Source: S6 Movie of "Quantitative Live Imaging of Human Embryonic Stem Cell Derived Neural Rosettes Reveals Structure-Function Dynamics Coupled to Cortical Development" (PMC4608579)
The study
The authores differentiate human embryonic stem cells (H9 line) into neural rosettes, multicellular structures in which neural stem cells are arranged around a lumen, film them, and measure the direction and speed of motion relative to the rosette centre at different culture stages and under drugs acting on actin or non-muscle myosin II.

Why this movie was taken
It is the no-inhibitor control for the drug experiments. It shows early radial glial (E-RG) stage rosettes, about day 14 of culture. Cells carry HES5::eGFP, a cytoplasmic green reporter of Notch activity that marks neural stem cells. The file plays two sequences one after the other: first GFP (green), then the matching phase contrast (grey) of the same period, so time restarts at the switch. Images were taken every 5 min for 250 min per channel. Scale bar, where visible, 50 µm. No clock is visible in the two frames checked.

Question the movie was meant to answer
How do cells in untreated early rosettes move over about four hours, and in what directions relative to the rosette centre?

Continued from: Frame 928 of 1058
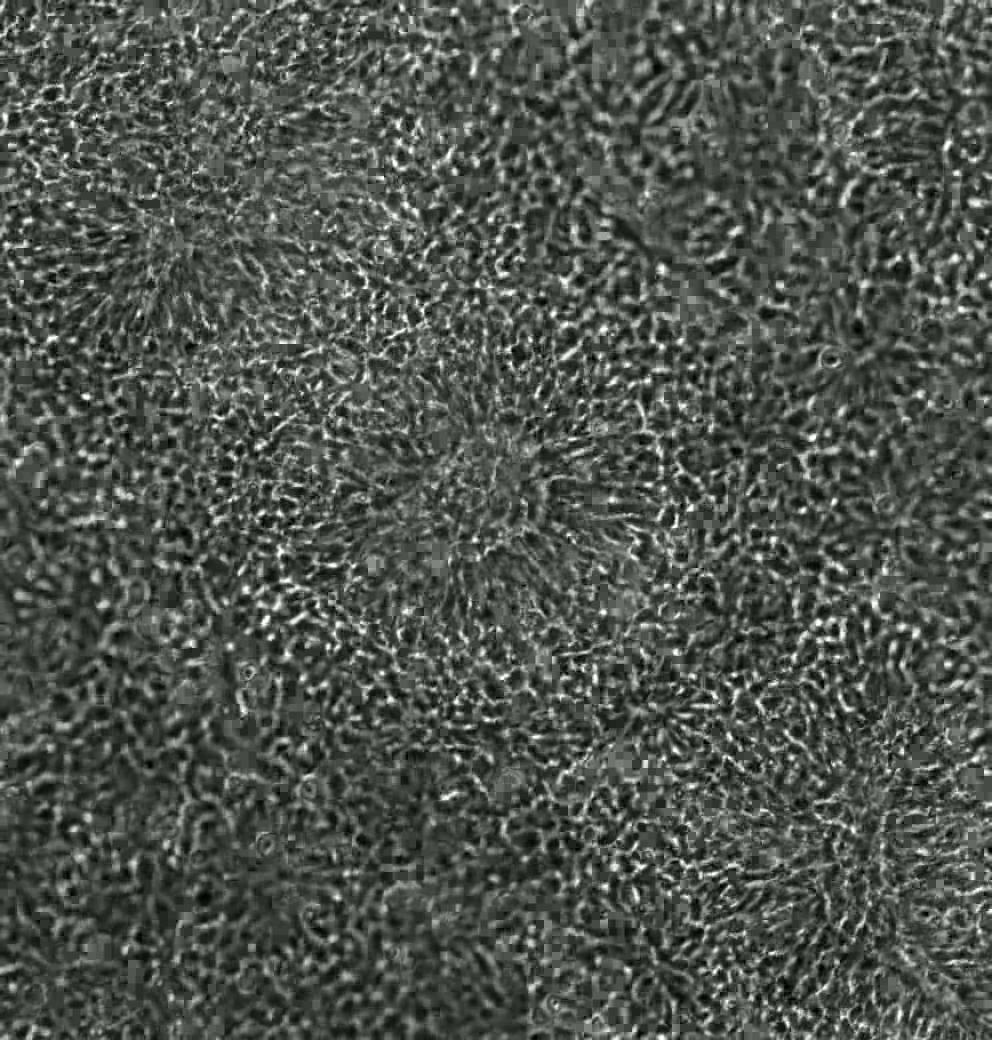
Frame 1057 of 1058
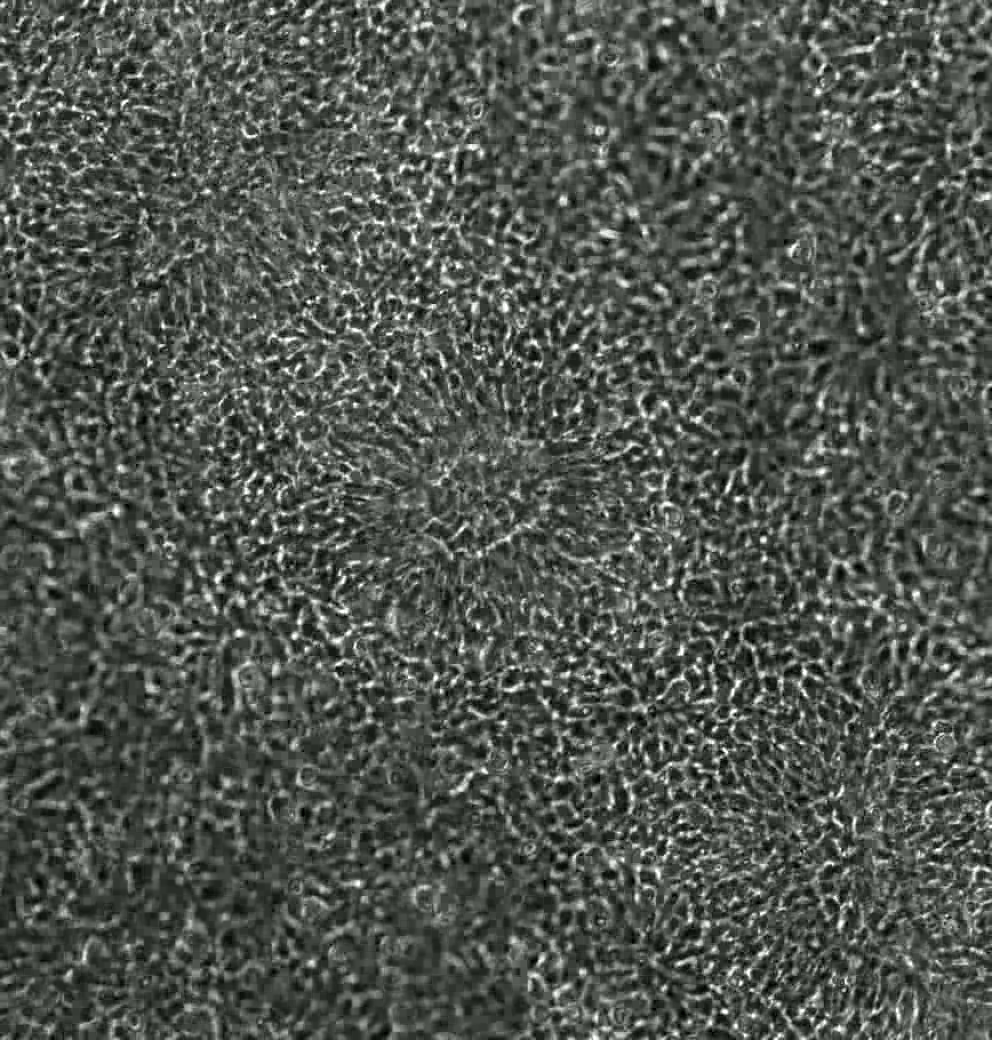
Neural stem cells keep shifting around fixed apical centres through the last hour or so, while rounded bodies come and go. The ring beside the far small rosette's centre persists for about 10 more minutes, then disappears by about 20. Its total lifetime of roughly 55 minutes could suit an apical mitosis, but no daughters appear, so a dying cell or debris that moved out of focus remains possible. The second ring, beside the neighbouring rosette's centre, sharpens early and stays nearly still to the end. It lies as close to that centre as the first did to its own, but it has now lasted more than 100 minutes without dividing, so a dying or overlying cell is more likely than a mitosis.

The first rosette's spokes blur midway, then converge again on the same centre, so its polarity was probably never lost. In the middle rosette, the curved line bordering the central mosaic is still in the same place, probably apical junctions or a lumen rim.

Overall, untreated rosettes are anchored but internally mobile. Phase outlines in all three large rosettes shift more along the radius than across it, most strongly in the middle one. Inward and outward steps are nearly balanced, in keeping with the inward and outward shifts of the few GFP-bright cells.

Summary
Rosettes are small polarised epithelia. In related neuroepithelia, apical junctions anchor progenitors at a central lumen while cell bodies shuttle radially with the cell cycle. The file holds 48 pictures per channel, so times below (5-minute steps) run to about 235 minutes.

In GFP, HES5-expressing cells form radial spokes in two rosettes and a less regular group in a third. By about 90 minutes, bright cells in the lowest rosette had shifted slightly in different radial directions, although the inward shift later looked less secure. Between about 110 and 145 minutes, a spoke in the middle rosette emptied along its outer part, moved inward by about an eighth of the radius and condensed into a sphere. It stayed circular until about 180 minutes, then elongated and merged into a streak by the end without visible division. From about 220 to 235 minutes, one cell body in the lowest rosette moved inward step by step.

The phase replay shows many tightly packed cells and several smaller rosettes. Outlines shifted repeatedly while the main centres, and a curved apical border in the middle rosette, held. Rounded bodies came and went, including a ring beside a small rosette's centre from about 140 to 195 minutes.

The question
The movie largely answers this. Untreated cells make small, individual movements, both inward and outward, around stable centres, with no visible collective drift, rotation or rosette disassembly. Comparing frames 1, 190 and 400 shows bright cells reshaping while spokes keep their centres; frames 532 and 1057 show the same anchorage in phase. Phase outlines move about 1.5 times as much along the radius as across it in the middle rosette and about 1.2 times in the other two, but almost equally in all directions outside rosettes. Inward and outward steps nearly balance, so no clear net flow remains. Individual GFP cells agree: outward creep of one (frames 58–190), inward steps of others (frames 255–322 and 487–520). Focus changes and overlapping cells keep single directions uncertain. Cytoplasmic GFP does not mark nuclei, so the movie cannot establish interkinetic nuclear migration or, alone, show the roles of actin or myosin II.

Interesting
First, the sphere in the middle rosette (about 135–180 minutes as a circle) could be a mitosis away from the lumen, a temporary swelling or a dying cell. Human neuroepithelial cells withdraw their basal process when they round for mitosis (PMC5290330), which fits the emptying spoke, and phase shows no refractile shrunken body there. No daughters were resolved, so confidence is low to moderate. H2B-mCherry with a live caspase reporter would distinguish them.

Second, small rosettes on the far side of the middle one have only about a third of its GFP (frames 1 and 532), whereas the small rosette between the middle and lowest is nearly as bright as the upper. Notch is needed to maintain mouse stem-cell rosettes (PMC3651093), so the far ones may run on weak Notch activity, or the reporter may be silenced or out of focus. I am fairly sure of the mismatch, not its cause. Confocal stacks with PAX6, ZO-1 and HES5 transcript staining, plus Notch inhibition, would test this.

Third, the middle rosette has a broad mosaic centre bordered by a curved line that persists from about 20 minutes to the end, whereas small rosettes converge on compact points. Large rosettes may have widened their apical surface by growth or fusion. Confidence is moderate for the difference, low for the mechanism. Live ZO-1 imaging over days and mixed-colour clones would test it.

